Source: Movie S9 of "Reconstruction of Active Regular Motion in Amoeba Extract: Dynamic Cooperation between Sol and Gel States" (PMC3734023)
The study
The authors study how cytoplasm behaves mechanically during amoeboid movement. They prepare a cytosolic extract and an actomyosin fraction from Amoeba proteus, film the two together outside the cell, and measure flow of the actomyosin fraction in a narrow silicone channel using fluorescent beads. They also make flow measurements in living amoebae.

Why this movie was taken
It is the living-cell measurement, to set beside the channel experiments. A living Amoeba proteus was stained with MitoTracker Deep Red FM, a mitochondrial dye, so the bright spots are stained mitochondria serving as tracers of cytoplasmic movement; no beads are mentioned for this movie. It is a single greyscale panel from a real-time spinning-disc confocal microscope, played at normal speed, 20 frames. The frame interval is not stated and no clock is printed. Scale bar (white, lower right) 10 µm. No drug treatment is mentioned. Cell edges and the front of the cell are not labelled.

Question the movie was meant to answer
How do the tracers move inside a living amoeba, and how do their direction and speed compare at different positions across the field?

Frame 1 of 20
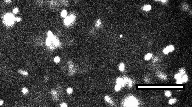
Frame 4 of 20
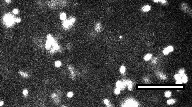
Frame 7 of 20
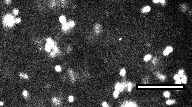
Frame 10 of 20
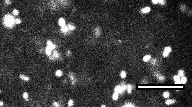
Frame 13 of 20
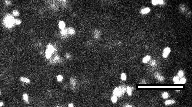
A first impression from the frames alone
The slow flank may be contracting: its bodies draw slightly together and its heading turns inward going downstream. The notes treat the right flank as a plateau moving as one. Measured by eye over the whole movie, there is a pattern within it. The upstream paired body advances about 1.4 µm along the flow with only about 0.4 µm inward. Bodies midway advance about 1 µm with about 0.8-1 µm inward. Those farthest downstream advance only about 0.5-0.8 µm with about 0.8-1.4 µm inward. The heading therefore turns from along the stream to across it. The upstream and downstream ends also come about 0.9 µm closer over roughly 20 µm, a shortening of about 4-5%. Two bodies at nearly the same distance from the stream also close up along the flow, so cross-stream shear alone does not easily explain it. Actomyosin gels are known to contract, so inference allows a slowly contracting gel-like flank that squeezes inward. Material leaving the focal plane, or a curved channel, would look similar. The differences are only a few pixels.

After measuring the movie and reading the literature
Slow cytoplasm beside an amoeba's stream turns inward
In one film of one living amoeba, all eight slow mitochondrial bodies tracked beside the fast stream drift toward it, and the three farthest downstream do so most steeply, but the film cannot show whether that cytoplasm is contracting or just following a converging flow.

The test that matters most went against a firm conclusion. If the slow cytoplasm were contracting, its bodies should draw together in the plane. Over the whole film the eight bodies give a divergence of -5.4±3.3%, with an interval that includes zero. Depth motion, actin, myosin and inhibition cannot be examined in this film. Contraction is therefore untested, neither shown nor excluded.

What is seen is a pattern in one film of one cell. A fast stream runs inside slower, stiffer cytoplasm. On its right, 8 of 8 slow bodies drift toward the stream, and the 3 farthest downstream head more steeply inward (55-60°) than the other 5 (19-45°). With cross-stream position in the model the turn is 1.6±0.3° per µm (p=0.004), but without body C it loses significance, and in the six bodies clear of the scale bar and edge it is borderline. The reader's by-eye distances are broadly right. Of the 0.9 µm end-to-end closing, which uses the lowest body, about a third is ordinary shear.

Timing matters too. Playback skips about three intervals at frames 14-15 and one at 17-18. In the gap-free early frames the divergence is stronger, -7.5±2.0% (p=0.01), mainly across the stream. In the later half it is not significant and lies along the stream. A steady contraction should not change axis so quickly, and these windows were chosen afterwards. Simulated bodies show that 5% could be measured within 0.3%; the limit is that neighbours move differently by over a pixel and some rotate or change focus.

A converging flow is my preferred reading, at about one in two. In the lower field both sides move toward each other (n=10), and stream patches are faster downstream. But simple narrowing should also speed up the flank, which slows, and single tracks are mixed. A bend alone fits poorly because stream and flank turn opposite ways.

Other movies do not repeat the turn. In the whole-cell movie, rear gel moves faster than front gel, as rear shortening predicts, without consistent inward motion. Four flank fits in the extract show no contraction, two of them too imprecise to count.

The paper plots only speed across the stream; its trajectory figure and cartoon do not cover this. Contracting gel and pressure-driven flow are known in this species. What is left is a small, plausible along-stream pattern needing many more tracers, in depth.

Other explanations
Active contraction of a gel-like flank: about 25%. For: divergence is negative in all four time windows, nominally significant in the two early ones (p=0.01, 0.02); shear-corrected pair strains are -2.3 to -4.3% (6 of 6 pairs, sharing bodies); rear gel outruns front gel in S1. Against: whole-movie divergence p=0.16, and the contracting axis switches from across to along the stream between halves. In-plane convergence alone is not contraction. No actin or myosin label, inhibitor or depth data. If the film lasts about 0.9 s (inferred from matching peak speed to Fig. 4C), it would be 3-4% per second along the stream.

Individual body motion and few tracers: about 20%. For: adjacent bodies differ by 1.1-1.5 px, and the result depends on C and on bodies near the bar or edge. Against: 3 of 3 downstream bodies steeper than 5 of 5 others.

Curved channel alone: about 5%. Against: stream heading goes from -11° to about +8° while the right flank turns the opposite way.

Drift, zoom or clipping: not the main cause. Uniform drift makes no gradient; clipping shifts I and J by about 1 px or more; dropped frames alter timing, not paths.

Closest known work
PMC3734023, opened (source, nearest): same movie, cross-stream speed and slip plane; left over as new is only the along-stream pattern inside the slow flank.
PMC9986612, opened in passages: A. proteus driven by cortical actomyosin contraction; measures membrane, not internal flank flow.
PMC12854278, opened in passages: A. proteus extracts contract and gelled regions constrict; in vitro.
PMC6688797, opened in passages: Physarum model compares gel velocity with measured ectoplasm velocity; other organism.
PMC4424669: not in the open collection, not read.
Gel-tube shortening and recruitment of gel into the stream are established knowledge; the older papers were not read here.

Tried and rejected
First tracker let dim F lock onto E and mixed I with J; replaced by separate windows and a two-centre split. Threshold segmentation stopped on dim G (error). Cluster H and top pair A left out because the bar and frame edge cut them. Patch correlation agreed on convergence but gave 54° for C and 88° for G, against 33° and 59° by centroid. Far-flank fit (C, D, I, J) gave divergence +0.096±0.027, against contraction, with one degree of freedom. Fits without J, without F and G, or on bright bodies gave -0.061 to -0.098, none below p=0.05 where tested. Dense optical flow on S1 used only as a picture.

